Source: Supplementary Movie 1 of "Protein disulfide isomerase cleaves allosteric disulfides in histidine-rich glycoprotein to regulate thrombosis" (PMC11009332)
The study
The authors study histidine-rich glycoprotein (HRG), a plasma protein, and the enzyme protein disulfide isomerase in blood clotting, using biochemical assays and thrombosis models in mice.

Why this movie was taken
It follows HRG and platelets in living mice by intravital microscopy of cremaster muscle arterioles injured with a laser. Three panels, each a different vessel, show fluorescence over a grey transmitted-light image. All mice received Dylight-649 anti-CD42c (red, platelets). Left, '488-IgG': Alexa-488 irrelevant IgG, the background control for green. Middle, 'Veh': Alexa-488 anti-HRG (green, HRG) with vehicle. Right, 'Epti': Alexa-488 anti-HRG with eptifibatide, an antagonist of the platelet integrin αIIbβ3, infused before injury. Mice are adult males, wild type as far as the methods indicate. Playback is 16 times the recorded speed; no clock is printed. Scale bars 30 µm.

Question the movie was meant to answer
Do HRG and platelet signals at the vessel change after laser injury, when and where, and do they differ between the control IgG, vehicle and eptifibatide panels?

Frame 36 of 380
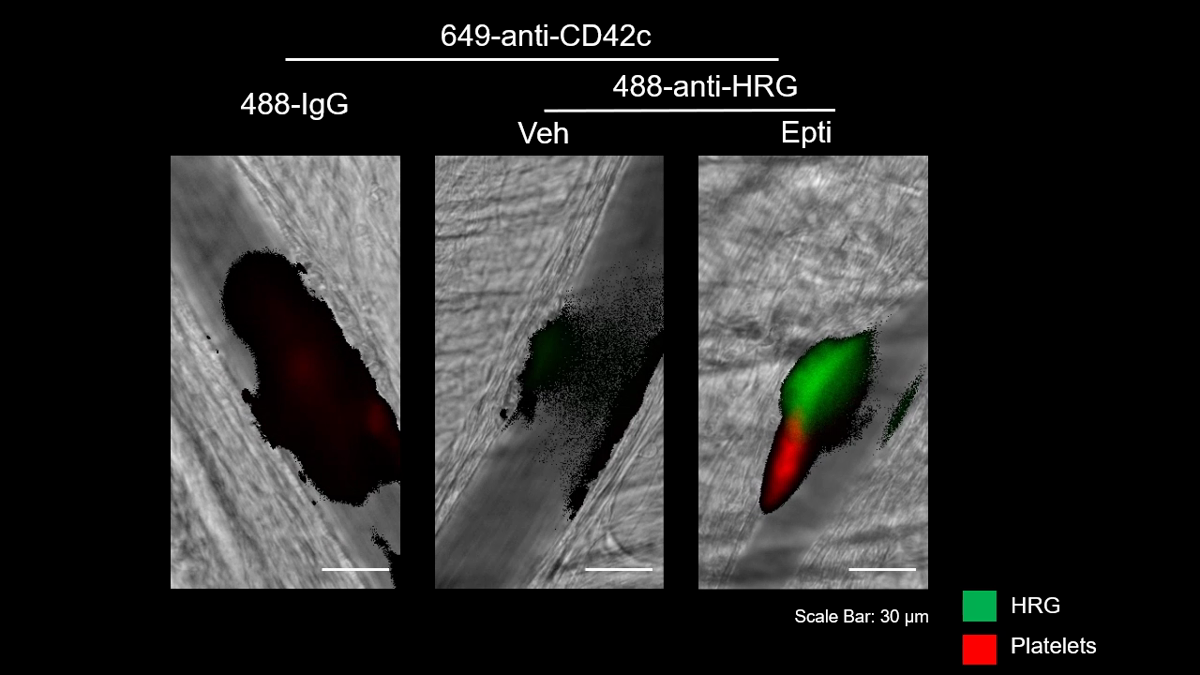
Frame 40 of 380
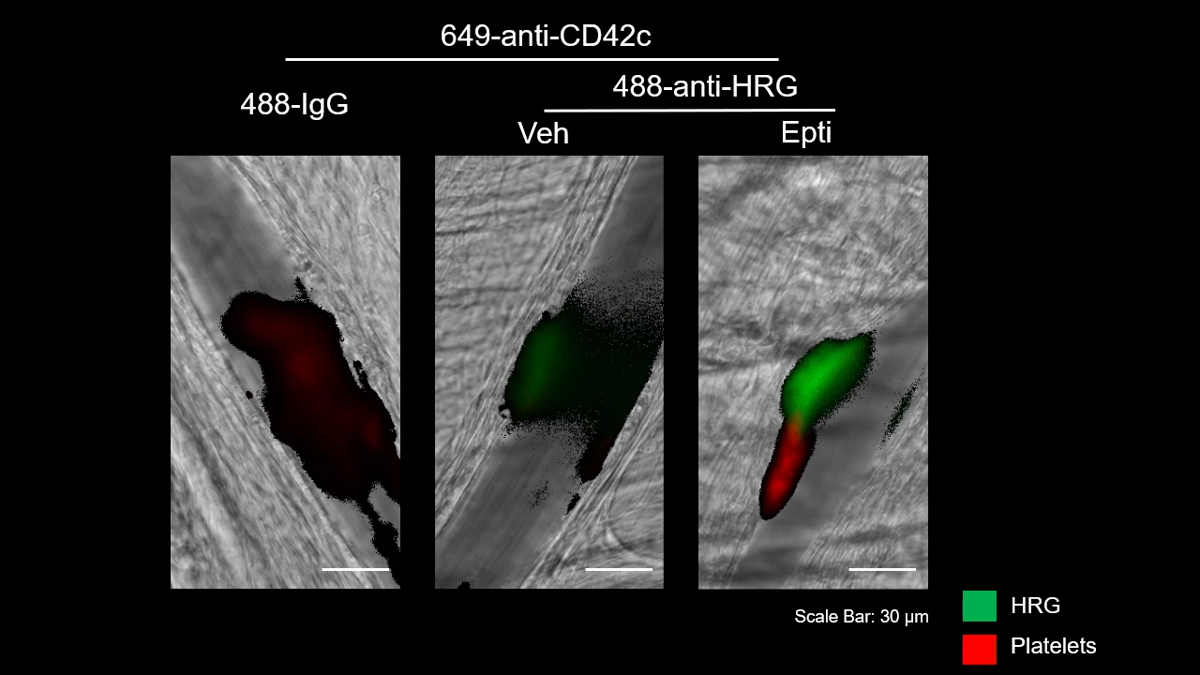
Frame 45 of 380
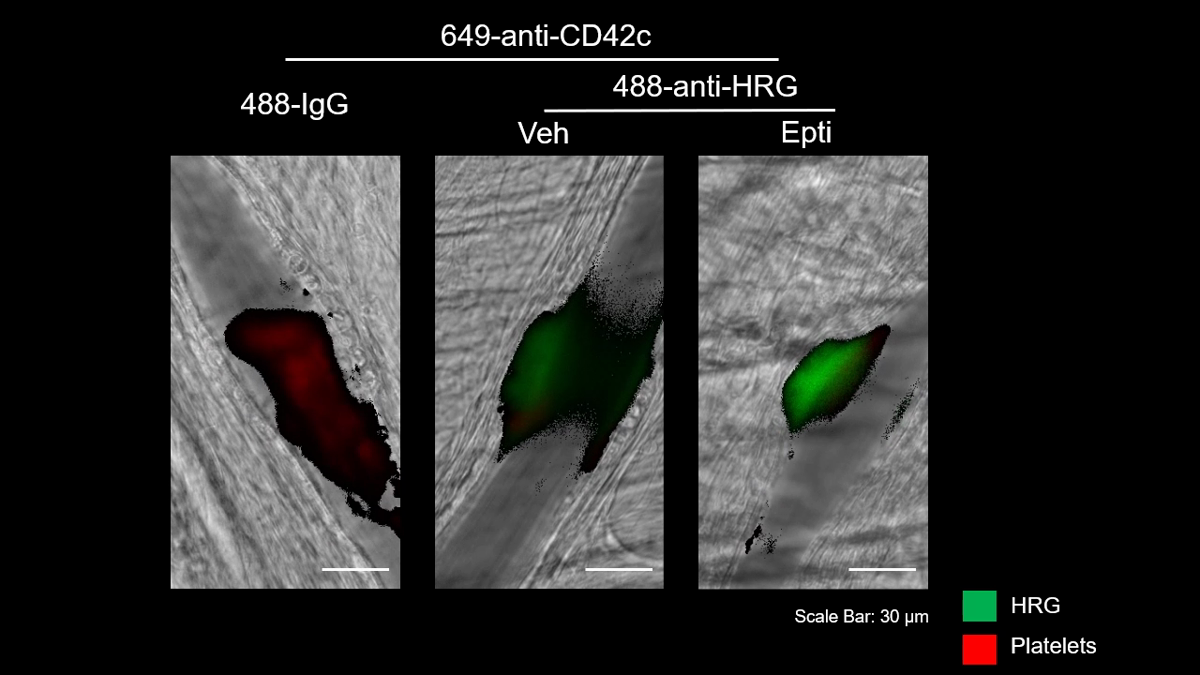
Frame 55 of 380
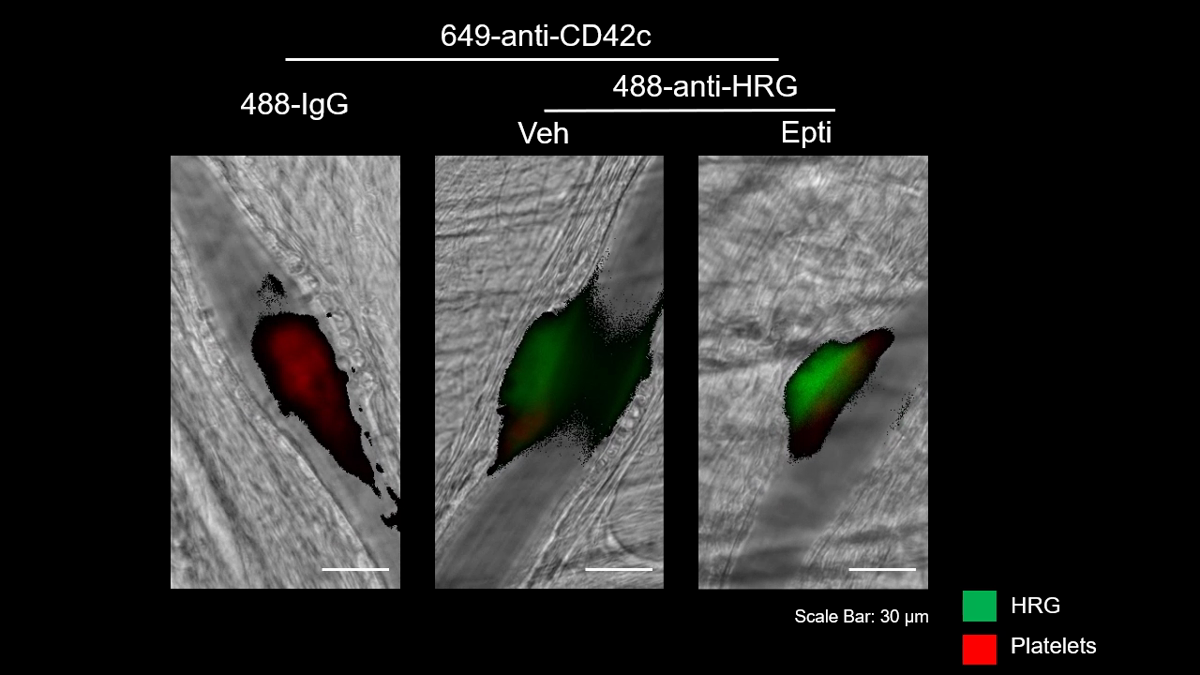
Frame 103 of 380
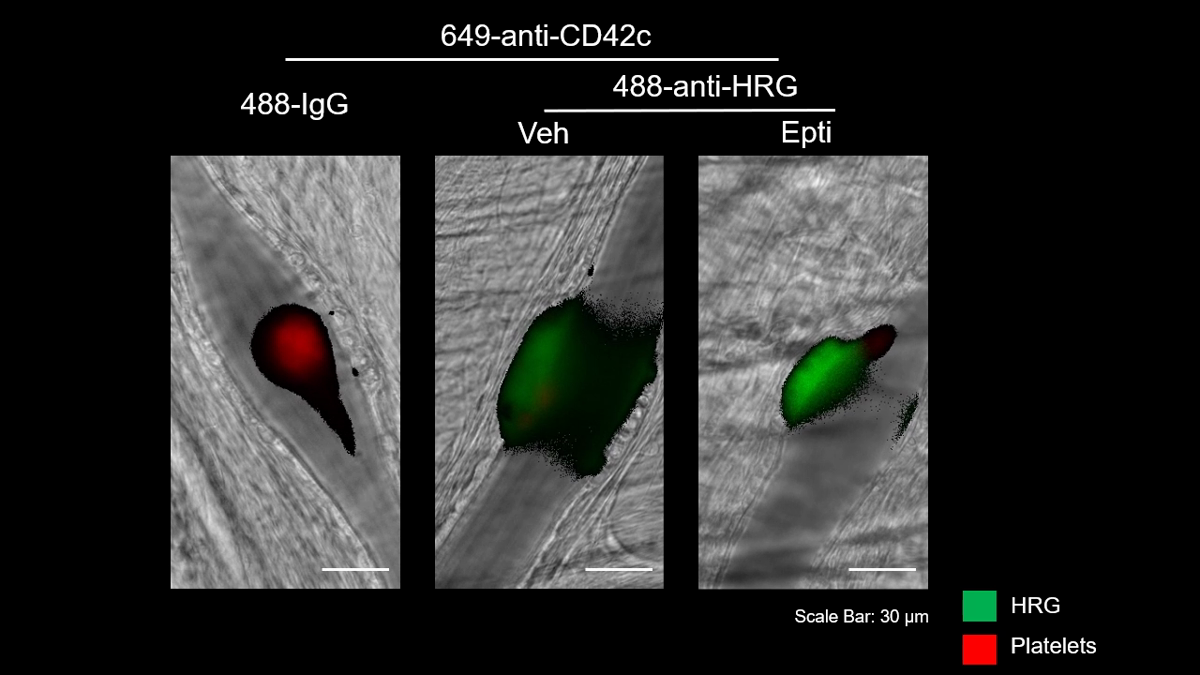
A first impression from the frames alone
HRG precedes the lasting thrombus and keeps rising after platelets peak and regress. Frames: HRG is detectable at 36 with no distinct local platelets, builds through a platelet-poor interval to 103, and continues to rise while platelet signal peaks near 179 and falls. Established: plasma HRG can bind fibrin(ogen). Inference: HRG binds a wall or fibrin substrate that outlives platelet mass, or HRG exchange from plasma continues. Photobleaching would lower the signal, so it does not explain the rise; slow focus drift might.

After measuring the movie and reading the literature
HRG keeps rising as platelets leave clot
In the one laser-injured mouse arteriole that can be checked here, signal from the blood protein HRG appears at once on the injured wall and keeps increasing while the later platelet mass grows and shrinks; the source paper already plots this time course.

What cannot be tested comes first. These movies carry no HRG-fibrin co-label, no fibrin blockade and no focus-independent stack, so they cannot name what HRG binds. An early drift check of mine was void because it measured caption text; repeated on tissue, it shows lateral drift of at most about 3.6 pixels in the vehicle panel and no sharpness trend over the late rise, but slow axial focus change remains possible.

The observation itself holds in 1 of 1 vehicle vessel with both channels. HRG signal appears on the injured wall at frame 36, builds through a platelet-poor interval and continues up after platelets peak at frame 179. By frame 379 displayed platelet signal is down 83% and HRG up 87%. A region fixed at frame 60 gives the same result, as do its pixels without platelet signal at four checked frames. Movie 2's vehicle vessel, with no platelet label, also rises late; its rutin vessel does not.

Several measurements narrow the claim. Red signal lines the opposite wall by frames 37-38 and a small wave follows, and the authors' own overlay has HRG and platelets coinciding at the start. HRG precedes the lasting thrombus, not demonstrably the first platelets. HRG dips as platelets surge, suggesting some masking. Vehicle medians in Fig. 5d and Fig. S7b flatten early, so the late rise is not general across cohorts.

The best general explanation is continuing capture of plasma HRG on a wall or core substrate that outlasts the platelet shell. The authors favour endothelial heparan sulfate with PDI and platelet zinc, supported by CD31 overlap and PDI inhibitors. Fibrin is a fair rival: it also outlasts platelets in Movies 4 and 5, and HRG enters fibrin clots. The authors counter that eptifibatide lowers HRG but spares fibrin, citing earlier work. In the one eptifibatide vessel HRG starts early and stays flat, but that panel jumps and the group curve rises slowly, so platelet dependence is only suggested. Directly labelled HRG decays in Hrg-/- mice, leaving an antibody-loading effect open.

None of the observation is new. The source states that HRG precedes the major platelet peak and plots both curves over 33-36 thrombi per group. Vitronectin, in the same model, also arrives early and persists. I score it low.

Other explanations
1. Fibrin as a growing substrate (about 35% as major contributor). For: fibrin persists or rises as platelets fall in Movies 4 and 5 and in Figs 6e, 7h; HRG enters fibrin clots (PMC7468120). Against: the authors report eptifibatide cuts HRG by 58% and cite earlier work that it spares fibrin (not measured here); in Movie 5 WT fibrin is weak early while HRG starts at once; in the Movie 4 control fibrin plateaus (0.39M to 0.35M), unlike HRG here.
2. Tracer effect: antibody slowly loading bound HRG (about 15%). For: directly labelled wt-HRG in Hrg-/- mice decays to baseline by about 80-90 s (Fig. 8d). Against: irrelevant IgG plateaus by about 50 s near 4e6 versus 2.2e7 (Fig. 4b), though that tests trapping, not specific loading; Fig. 8d is far dimmer and noisy.
3. Less optical masking as platelets shrink (about 10% as the main cause, more for part of the rise). For: the 141-160 dip, deepest under platelets (61.7 to 49.4) but also in the platelet-free part (46.2 to 41.3); a check. Against: the signal then passes its pre-dip value, in the platelet-free pixels too (85.6).
4. Focus drift or display (about 5-10% in this movie). Not excluded by the movie after my correction; the group median in Fig. 4b and 2 of 2 vehicle vessels argue against it.
5. Platelet-derived HRG retained at the wall: cannot be excluded.

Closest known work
PMC11009332 (source, opened): same experiment, same curves. Left as new: nothing in the observation; only the unsettled late substrate and tracer question.
PMC5321760 (opened): vitronectin, another PDI substrate, same laser model; appears before platelets on endothelium and remains after 200 s; differs in peaking at 80-100 s and not being significantly reduced by eptifibatide.
PMC7468120 (opened): states HRG binds fibrinogen and enters fibrin clots; clinical and in vitro, no intravital kinetics.
PMC10706850 and PMC6148461 (abstracts in search only, not opened): zinc and HRG-heparin binding.

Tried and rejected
Display saturation and duplicate frames: not found. Lateral drift: present, at most about 3.6 px in the vehicle tissue region, too small. My first drift test and the eptifibatide one are void because they covered caption text. Axial focus: no sharpness trend over 179-379 in one region, not excluded. Strict HRG-before-any-platelet order: not supported. Universal late rise: weakened by Fig. 5d and Fig. S7b. Red rim at frame 36: withdrawn. Fixed-ROI test in the eptifibatide panel: fails after the panel jump.

